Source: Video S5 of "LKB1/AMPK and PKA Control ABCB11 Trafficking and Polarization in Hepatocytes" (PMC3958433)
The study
The authors culture primary hepatocytes from control and liver-specific LKB1 knockout mice between collagen layers (collagen sandwich) and test whether the kinase LKB1, and drugs acting on related signalling, affect transport of the bile acid transporter ABCB11 to the canalicular (apical) membrane.

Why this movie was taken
It is one of three movies used to track intracellular vesicles (control, LKB1−/−, and LKB1−/− pretreated with a cAMP analogue). Here LKB1−/− hepatocytes expressing ABCB11-YFP from an adenovirus were pretreated with 200 µM 8-Br-cAMP for 24 hours. The single greyscale channel is ABCB11-YFP. Gain was set extremely high to reveal intracellular vesicles, so the canalicular membrane signal is saturated. Live spinning disk confocal imaging at 37°C, maximal projections; the companion control movie was taken 5 days after transduction. Playback is 10× real time; no clock is printed and the frame interval is not stated. Scale bar 10 µm; its position differs between the first and last frames.

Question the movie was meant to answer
How do ABCB11-YFP-containing vesicles move in these pretreated cells, how fast, and is there any preferred direction?

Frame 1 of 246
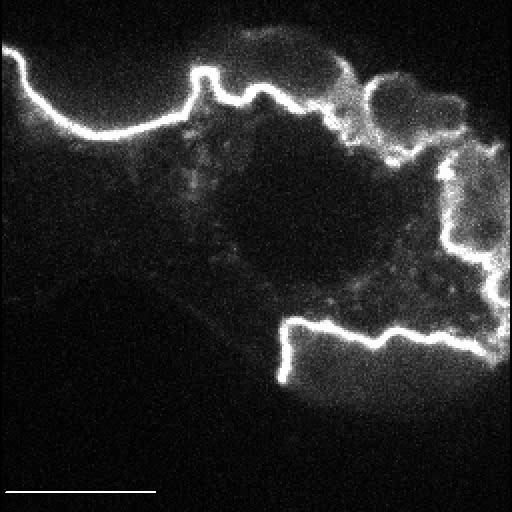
Hepatocytes in a collagen sandwich rebuild polarity, and neighbouring cells seal tight-junction-bounded bile canaliculi between them. ABCB11 in the apical membrane of these canaliculi uses ATP to pump bile acids into the lumen. Other work shows that it also cycles through a Rab11-positive recycling endosome pool, with microtubules and actin-based motors carrying it to and from the surface, and that cAMP can promote its delivery. LKB1, acting partly through AMPK, supports canalicular network formation. This movie asks how ABCB11 carriers move when LKB1 is missing but the cells have had 24 hours of a cAMP analogue.

At the start, these cells hold abundant ABCB11-YFP at the apical surface: sharp, continuous, saturated borders flank the central cell on several sides. The rounded, hazier profiles beyond them are probably dilated canalicular lumens, with their curved walls flattened into the projection. Inside the cell, a much fainter pool of small puncta lies around a dark, roughly 11 µm region, probably the nucleus, especially in the cytoplasm between it and the canalicular membranes. These puncta are the likely carriers. A single frame cannot show whether they are arriving, leaving or idling, and saturation prevents comparing membrane with vesicle amounts.

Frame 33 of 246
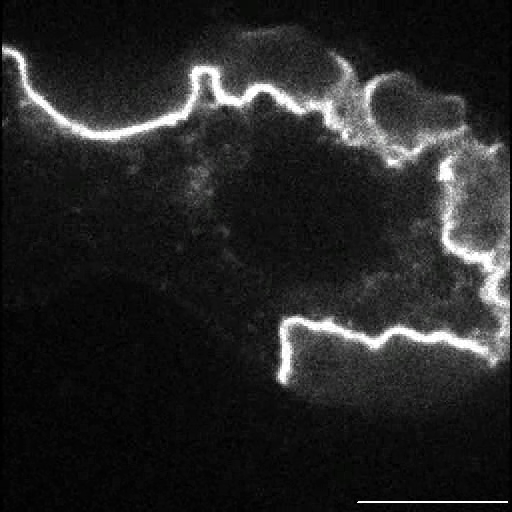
The apical surface holds still while the ABCB11 pool beneath it keeps rearranging. Canalicular borders retain every bend, and the rounded lumens neither visibly swell nor contract, consistent with membrane supported by tight junctions and pericanalicular actin. The carriers' changes are therefore not caused by the whole cell drifting.

Between the nucleus and the lower and right-hand canaliculi, waiting and moving carriers mix. One punctum, roughly 1.5 µm from the lower canaliculus, keeps its place to within about 0.3 µm until about frame 22 and is then lost, as a tethered or paused vesicle would be. Around it, other spots fade or shift, and short streaks and a small curved profile appear transiently. These may be tubular endosomes, vesicles blurred by movement, or neighbours overlapping in projection. By contrast, the cluster on the nucleus's other side stays in roughly the same place while its internal pattern changes, as a recycling endosome or Golgi-associated hub with exchanging carriers might.

Nothing here shows net flow toward the membrane. Few of the faint puncta can be followed for long, so any preferred direction remains open, and saturation would hide any insertion.

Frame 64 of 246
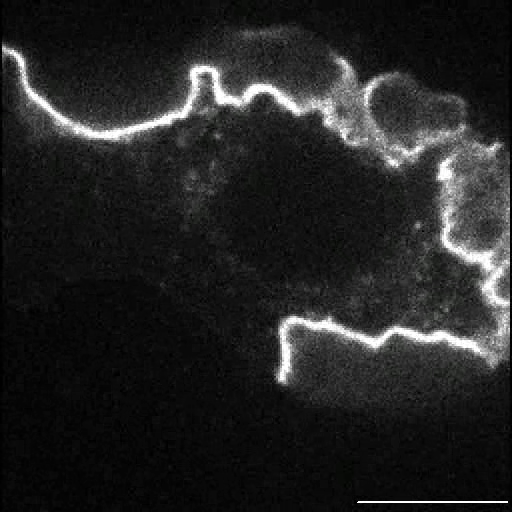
Some ABCB11 carriers now appear to linger beneath the apical membrane instead of travelling straight to it. Next to the right-hand canaliculus, a faint curved profile gives way to a compact punctum, which then stays roughly 2 µm from the membrane, shifting by only about half a micrometre. It could be a vesicle tethered to actin or paused on a microtubule, or an endosome changing shape; its origin is unresolved. Nearer the lower canaliculus, another punctum can be tentatively followed over a similarly small displacement, while brief streaks nearby suggest that other carriers are faster or tubular. Pausing and rapid movement thus probably coexist, without a visible bias toward the membrane.

On the nucleus's other side, the cluster loosens into scattered spots, some lying closer to the upper canaliculus. That fits carriers exchanging with a hub, but focus changes could contribute, and no delivery is seen. The canalicular borders remain stable.

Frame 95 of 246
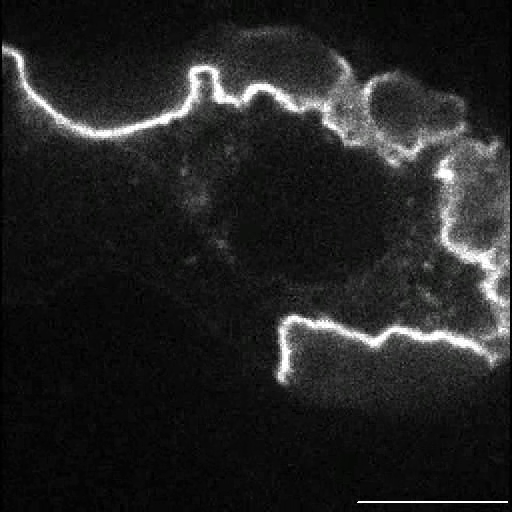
An ABCB11 carrier at the cell's outer side now reverses direction, so at least some transport here runs both ways along what is probably one track. Across the nucleus from the right-hand canaliculi, a punctum waits until about frame 71, then travels about 1.6 µm away from the perinuclear pool by frame 82. It pauses briefly, stretches, and from about frame 85 runs back, covering about 2.3 µm toward the pool by frame 95. It elongates along its path while moving and rounds up when it stops, as a carrier pulled by opposing motors, or switched between them, would. Meanwhile the pool gathers into a hazy patch and then resolves into spots, some along the nuclear edge.

On the other side, the punctum held about 2 µm from the right-hand apical membrane backs away by about 0.7 µm between frames 72 and 79, lingers there and fades, so it shows no delivery. A second punctum waits until about frame 78, then shifts about 1.2 µm toward the right-hand canaliculus and stops short of it, with a short streak below that may be a tubule. One carrier thus withdraws while its neighbour approaches.

The canalicular borders hold their shape, including the small looped profile at the right-hand corner. These moves are therefore the carriers' own.

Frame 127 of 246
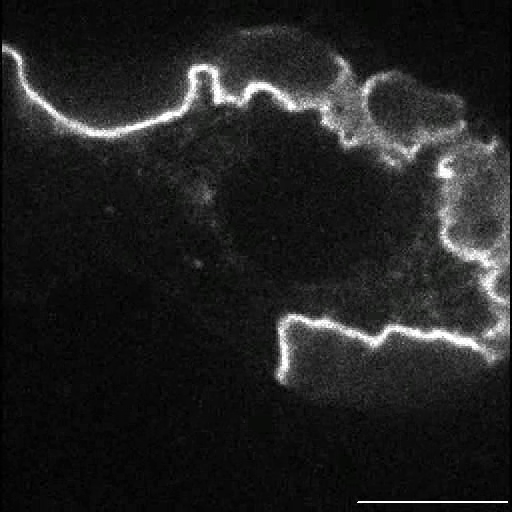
The two sides of the cell now diverge: ABCB11 carriers stay distinct on the far side of the nucleus while those near the right-hand canaliculi lose definition. There, the punctum that had approached the right-hand canaliculus slides about 0.8 µm back toward the nucleus by frame 107 and dissolves by about frame 113. The other puncta also soften into haze. They could have dispersed, left focus or fallen below detection. Uniform bleaching is a poor explanation because puncta across the nucleus become more distinct over the same frames. No tracks reach the membrane, so the loss is not evidence of delivery.

Across the nucleus, the returning carrier finishes its inward run at about frame 102, less than 2 µm from another punctum on the nuclear edge, then backs off by about 0.7 µm and parks. From about frame 111 it moves by no more than a few tenths of a micrometre, so a long run can end in a long pause, probably by tethering or release from a motor. The pool above it condenses again into a patch, as a recycling hub might. A further punctum appears near frame 121, roughly 7 µm farther out, without a traceable route.

The canalicular borders keep their shape throughout.

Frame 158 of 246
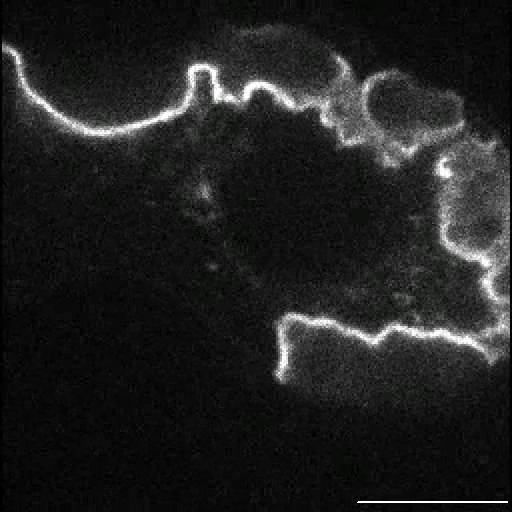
ABCB11 carriers return to the cytoplasm beside the right-hand canaliculi, so their earlier loss of definition there was reversible and no sign of a spent pool. Several puncta reappear from about frame 136. One of them settles about 1 µm from the lower canaliculus by about frame 145 and stays. Around frames 152–155, a streak and a second spot line up above it, giving a row of roughly 5 µm from near the nucleus toward the lower canaliculus. By frame 158 the row has broken into separate puncta. It was probably a tubular carrier or vesicles sharing a microtubule, though chance alignment in the projection is possible. The lowest spot was in place before the row formed, so the row is not seen delivering it, and no fusion is visible.

Across the nucleus, the outlying punctum stays put until about frame 140, then stretches and runs about 2.3 µm inward, toward the perinuclear pool, by about frame 155, where it stops. Such pause-then-run behaviour fits motor-driven retrieval. The pool tightens into a single bright spot near frame 145 and loosens slightly, while the parked punctum below it creeps about 1 µm toward the nucleus. Carriers therefore show directed runs without one common direction.

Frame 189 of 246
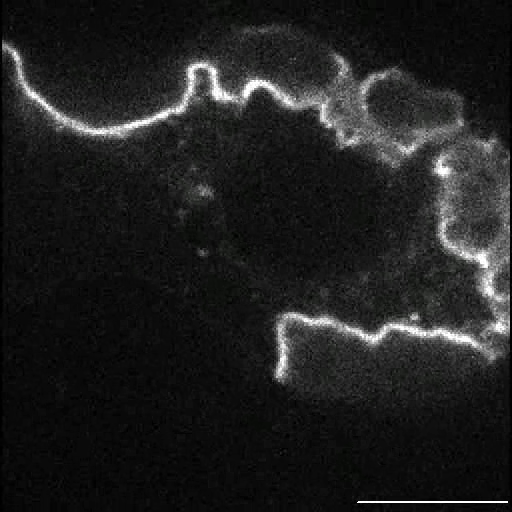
An ABCB11 carrier waits just beneath the apical membrane and gains signal there, the clearest case so far of a carrier held close to its likely target. The spot about 1 µm from the lower canaliculus, the lowest of the earlier row, stays within about 0.4 µm throughout. It brightens steadily while remaining about 0.5 µm wide, and its signal above the surrounding cytoplasm roughly doubles even as that cytoplasm dims. In other work, microtubules stop short of the canalicular membrane and hand their endosomes to pericanalicular actin (PMC4582071), so the spot is probably tethered in that layer. It may be gaining cargo or merging with other vesicles, although a shift into focus would also brighten it. It has not visibly fused, so waiting near the membrane is not the same as insertion.

Elsewhere in that cytoplasm the other puncta soften into haze, so this side empties again while one carrier persists. Across the nucleus, the perinuclear pool keeps its place, as a lasting hub would. The punctum below it fades, and a spot reappears about 1 µm nearer the pool; whether it is the same carrier is uncertain.

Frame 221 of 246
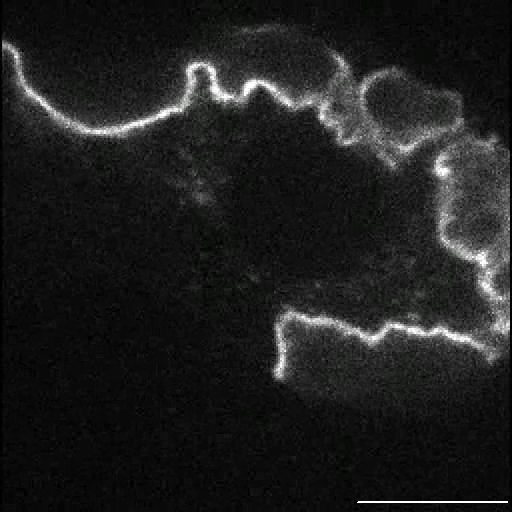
ABCB11 carriers now run along the nuclear edge away from the perinuclear pool and toward the near corner of the lower canaliculus, the first outward traffic that can be followed. Around frames 193–196 a streak more than 2 µm long lies on this edge. Its bright head then advances about 1 µm and slows near frame 204, about 1 µm short of the canalicular corner. A second streak appears farther back near frame 209, moves about 1.6 µm the same way and shrinks to a spot by frame 218. Two carriers following one path suggest microtubules skirting the nucleus. Neither is seen to fuse.

The carrier waiting under the lower canaliculus is brightest at about frame 193. For a few frames, around 192–198, a narrow bridge of signal joins it to the canalicular border. The bridge then disappears, and by about frame 207 the carrier has lost roughly half its signal above the cytoplasm and stretches to nearly 1 µm along the membrane, still about 1 µm away. Partial transfer of transporter would look like this, but tubulation, splitting or a focus change would too, and the border is too bright to report a small gain. The carrier stays, so full fusion did not occur.

The perinuclear pool holds its position but loosens into several spots, as a hub exchanging carriers might. Beside the right-hand canaliculi, only faint, changing puncta remain.

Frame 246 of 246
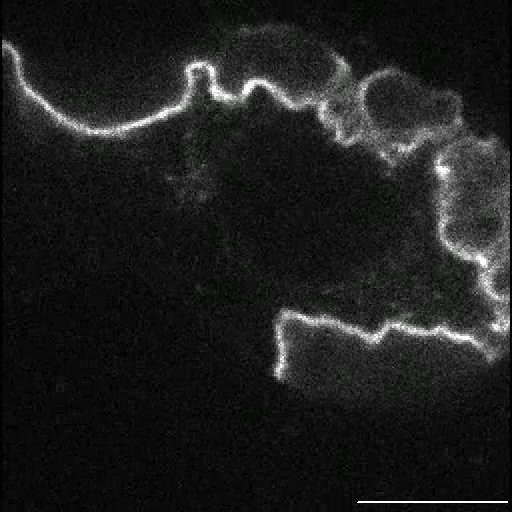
The outward route along the nuclear edge empties after its last carrier stalls. The spot followed along that edge advances another 0.3 µm by about frame 226, roughly 2 µm in all, and stops before the canalicular corner. Around frames 225–230 a faint arc of puncta and streaks links the pool with that corner, then breaks up by about frame 235. The arc matches the earlier path, probably along microtubules, but its own signal shows no clear direction. The pool ends as a loose cluster in its usual place, about as spread out as at the start, with faint spots reaching toward the upper canaliculus. Outward traffic or a focus change could explain these.

The carrier beneath the lower apical membrane persists at reduced brightness and slides about half a micrometre along the border, still about 1 µm from it. In the last few frames it fades into a faint oblique streak that slopes toward the border. This could be a tubule reaching the membrane or simply blur, so insertion remains unproven. Neighbouring puncta also fade, and lost focus or bleaching may contribute.

Across the movie, carriers mostly pause or shift by less than half a micrometre and make occasional runs, some toward the perinuclear pool and some away from it, so no single direction dominates. Without a stated frame interval, these notes give no speeds.

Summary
In these LKB1−/−, 8-Br-cAMP-treated hepatocytes, an abundant canalicular population of ABCB11-YFP coexists with a sparse intracellular pool. Other work links such pools to Rab11 endosomes and to microtubule- and actin-dependent transport (PMC7924332). No clock is available, so times are frame numbers. The 246 frames hold only about 160 distinct images, because many frames repeat the one before.

The long apical borders persist from frame 1 to 246 and drift by only about 0.4 µm. A cluster beside the nucleus loosens (64), condenses to a single bright spot (about 145), and relaxes to its starting looseness by 246, as an exchanging endosomal hub might. One peripheral carrier moves 1.6 µm outward (71–82), reverses and runs 3.1 µm inward (85–101), then parks. A second pauses until about 140, then runs 2.3 µm inward by 155. Two others move outward along the nuclear edge toward the lower canaliculus (195–204 and 209–226). Another waits about 1 µm beneath that canaliculus from about 145, brightens to 193, is briefly joined to the border by a bridge of signal, loses half its signal by 207, and fades into a faint streak by 246. Overall dimming fits bleaching, with focus change possible.

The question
The movie answers partly. Most ABCB11 carriers pause or jiggle, and occasional carriers run for 1–3 µm. Among 194 automatically followed puncta, 172 ended within 0.5 µm of their starting distance from the canalicular membrane, 12 ended nearer and 10 farther, so there is no preferred direction. The control movie, measured the same way, shows no bias either. This measure misses fast runs, in which carriers stretch and dim. The runs followed by eye go both ways: inward at 85–101 and 140–155, outward at 71–82 and, toward a canaliculus, at 195–204 and 209–226. Full fusion is not visible. Saturation hides insertion early; later the right-hand border falls below the ceiling, but bleaching would mask small gains.

Absolute speed is not answered. Runs average about 0.15–0.2 µm per file frame, but the frame interval is unknown. At 10× playback, 0.2 µm per frame would be about 0.5 µm/s only if the file plays at 25 frames per second, a rate that was not given. Faint puncta and projection make some tracks uncertain. One movie also cannot show what LKB1 loss or cAMP changed.

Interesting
1. Canalicular borders facing the central cell are sharp and bright, while opposite lumen walls are mostly faint (all frames shown). The neighbours may express less ABCB11-YFP, or their walls may slope through the projection. The asymmetry is clear, its cause is not. Unprojected stacks with a membrane marker and endogenous ABCB11 staining would separate these.

2. The subapical carrier stays about 1 µm from the membrane for some 100 frames, yet loses half its signal just after a brief bridge to the border (192–207). It may have passed on part of its ABCB11 without collapsing into the membrane, or tubulated, or shifted focus. Confidence in the long stay is high, in transfer low. Unsaturated, unprojected imaging with a pH-sensitive tag facing the vesicle lumen would report opening to the canaliculus.

3. A compact spot near the upper end of the right-hand canaliculus stays at the detector ceiling while neighbouring membrane dims by more than a third (1–246). Clipping could hide its own bleaching, so it need not be stable. It may be an ABCB11-rich subapical store or simply folded membrane. Confidence is low. Unsaturated imaging with Rab11 and membrane markers, plus photobleaching of the spot, would distinguish exchange from geometry.

